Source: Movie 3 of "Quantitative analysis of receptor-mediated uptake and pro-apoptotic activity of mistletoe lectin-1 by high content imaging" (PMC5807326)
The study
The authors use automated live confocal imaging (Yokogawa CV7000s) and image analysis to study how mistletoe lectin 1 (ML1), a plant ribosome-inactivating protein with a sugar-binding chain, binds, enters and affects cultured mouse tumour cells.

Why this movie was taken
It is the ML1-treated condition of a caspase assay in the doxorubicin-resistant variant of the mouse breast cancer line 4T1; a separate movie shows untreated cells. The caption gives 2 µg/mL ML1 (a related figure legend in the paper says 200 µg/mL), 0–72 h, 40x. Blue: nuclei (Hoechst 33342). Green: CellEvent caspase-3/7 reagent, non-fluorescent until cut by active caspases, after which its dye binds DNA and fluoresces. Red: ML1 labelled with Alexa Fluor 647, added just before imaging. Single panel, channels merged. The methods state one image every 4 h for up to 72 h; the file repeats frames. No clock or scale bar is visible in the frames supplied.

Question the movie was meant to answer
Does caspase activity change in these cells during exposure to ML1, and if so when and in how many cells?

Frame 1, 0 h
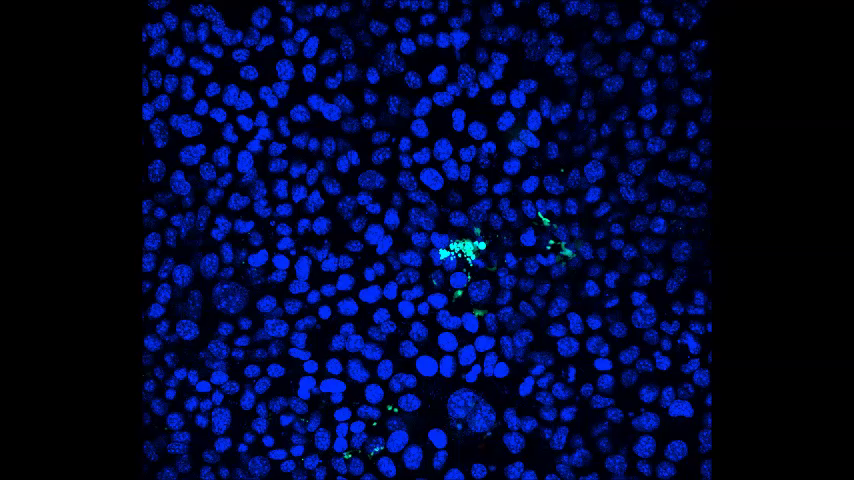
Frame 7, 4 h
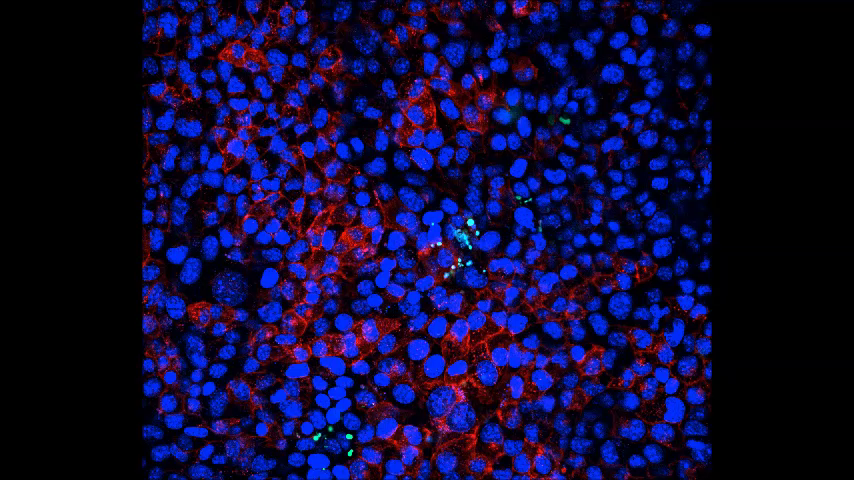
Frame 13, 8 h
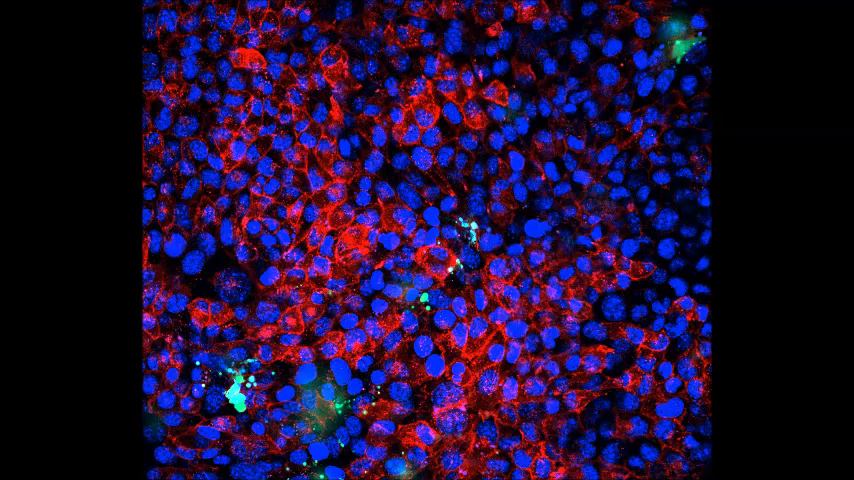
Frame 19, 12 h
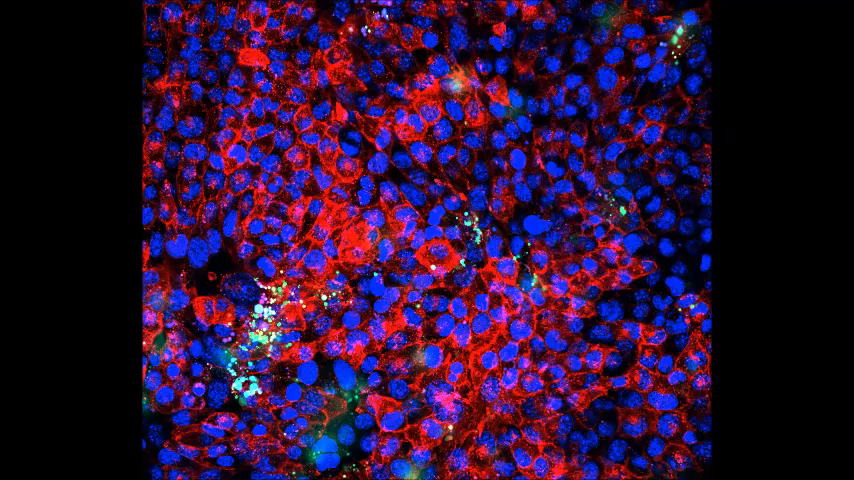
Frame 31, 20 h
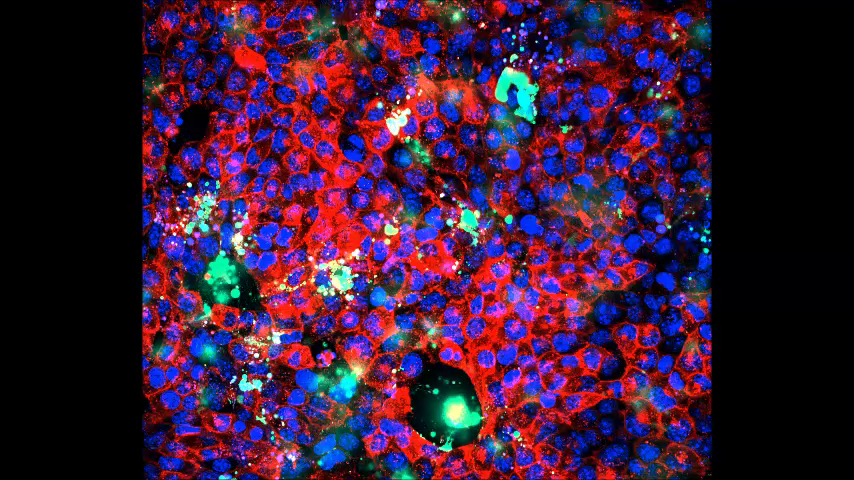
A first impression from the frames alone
Failure to remove dead cells, rather than earlier caspase activation, may separate treated from untreated cultures. In the notes' measurements, reporter area is similar or higher in untreated cells from 20 to 32 h. It then falls from about 30% to about 3%, while the ML1 culture stays near 50% from 44 h onward. In this movie the small reporter-positive cluster present at 0 h shrinks and scatters within 4 to 12 h, but many bodies formed later stay in place to 72 h. Reporter area therefore mixes new deaths with corpse persistence. A known route for removal is engulfment by neighbours, which needs living cells. Inference: ML1 may remove or disable the clearing cells, so part of the treated rise would be uncleared debris. Loss of the reporter-negative nuclei still shows real extra killing. Loose corpses floating away in the control would look similar.

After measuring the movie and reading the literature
Control's death signal fades; clearance difference unproven
The untreated culture seems to lose its dead-cell signal while the toxin-treated one keeps it, but remnants that stay in place in the untreated culture also dim strongly, so the fall in signal area cannot be read as dead cells being cleared, nor its absence as the toxin blocking clearance.

When cells die by apoptosis, a caspase reporter lights their DNA, and the remnants can persist, drift off or be eaten by neighbours. The first reader noticed that untreated 4T1-Res cells light up about as much as ML1-treated ones around 28-32 h and then lose the signal, and proposed that ML1 disables the neighbours that clear the dead. The decisive test, seeing engulfment, cannot be run here: the control has no membrane marker, and no lifetime measure was free of both dimming and movement.

The contrast is real in one field per condition. Reporter area is 25.8% with ML1 and 25.3% without at 32 h, then 34.8% and 2.5% at 72 h. At 20-24 h the treated culture is ahead.

Area is a poor guide to clearance. Control bodies refound in place from 32 h drop to about a fifth of their brightness by 72 h; ML1 bodies hold over 80%. Unsaturated control bodies dim at 6 of 6 start times, though the ML1 comparison is thin and one start time also halves. A crop shows the same clumps dimming. Scaling the threshold by this fading leaves control area flat. Fading is thus sufficient for the fall, but a percentile-based threshold did not remove it, so it is not proven to be the whole cause.

Persistence is mixed. Twenty hours after a 28-44 h start, bodies are refound in place more often in the control at 3 of 5 start times and within 0.02 at the other two. By 72 h control survival is lower at 7 of 7 start times, and chained tracks agree. Dimming may break those late matches: 70-83% of long control tracks end below detection.

The early difference has a simpler rival. In 5 of 5 intervals from 4 to 24 h, 67-81% of living ML1-treated nuclei are refound within 6 pixels after 4 h, against 31-37% in control. Remnants in a still layer would stay put; this link is inferred. In CT26, treated bodies stay in 19 of 19 intervals and control bodies go in 19 of 19, but control cells there are sparse and mobile and floating off is possible.

Why control bodies dim is unknown. Digestion in neighbours would rescue the idea; a published two-colour probe was built because caspase-GFP quenches after uptake. Bleaching alone fits less well.

The paper discusses neither clearance nor fading. Fig 8C shows untreated 4T1-Res rising to about 40% and staying there, unlike the movie's area. Extra killing by ML1 is real: reporter-negative nuclei end at 0 of 158, against 160 of 174 in control.

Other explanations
(a) Failed clearance under ML1: about 20-25% as a substantial contributor. For: points b and c above; faster early loss in control (start 20-24 h, 4 h survival 0.20-0.28 vs 0.51-0.52); in-place dimming could be digestion. Against: similar 20 h survival at 28-44 h starts; bodies scatter early in ML1 too; most treated bodies of 28-36 h also leave their place.
(b) Movement of living cells scatters control bodies: about 70% for the 12-24 h difference. In 5 of 5 intervals from 4 to 24 h, living nuclei refound within 6 px after 4 h are 67-81% with ML1 (n 211-314) and 31-37% in control (n 296-311), chance 17-29% (seen). One field each; that this causes body persistence is inferred. The 0-4 h interval is unusable (stage jump).
(c) Bleaching alone: about 20%. Same schedule in both, yet most ML1 bodies hold; dye freed by mass death could refill them.
(d) Detachment or floating off: about 20% contributor in 4T1-Res, likelier in CT26. No medium change is mentioned.
(e) Focus or thickening layer: about 20% contributor; sharpness holds, but buried bodies could dim.
(f) True extra killing: seen. Reporter-negative nuclei go from 295 of 295 to 0 of 158 with ML1 and from 287 of 287 (peak 344) to 160 of 174 in control (late counts affected by haze and debris).

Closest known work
Nearest opened: PMC7612538 CharON (opened, passages): a caspase reporter plus a pH reporter separate death from corpse digestion, and GFP-based caspase probes quench in acidic phagosomes; same worry about signal loss after death, but a different probe, with macrophages and fly embryos. PMC6695441 (opened, passages): dead-cell uptake by 21 normal cell lines, noting cancer cells do it; no toxin and no reporter-area bias. PMC4609350 and PMC7864402 (listing only): homotypic uptake of dead cells. PMC11719730 (abstract only): a Korean mistletoe lectin with cisplatin reduces breast cancer cell migration. Searches for toxin or mistletoe lectin impairing engulfment gave no match. What is left as new is only the specific caution for this movie pair: fading and movement confound thresholded reporter area.

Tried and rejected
Image correlation over time: from 28-36 h starts it decays similarly or faster in ML1, but from 52 h it is higher in ML1 (0.44 vs 0.27 at 72 h), and new bodies lower it. Relative thresholds from the 99.9th percentile still gave a control fall (9.25 to 1.72%), which goes against fading as the sole cause, though that percentile is set by the brightest, often saturated bodies. Chained tracking depends on match threshold; chance survival 0.02-0.21 at 8 h. A first CT26 area measure failed on the grey background and was redone. Control bodies curve around or abut nuclei, but inside cannot be told from overlap. No tool calls remained to test fading of ML1 bodies on more unsaturated cases.

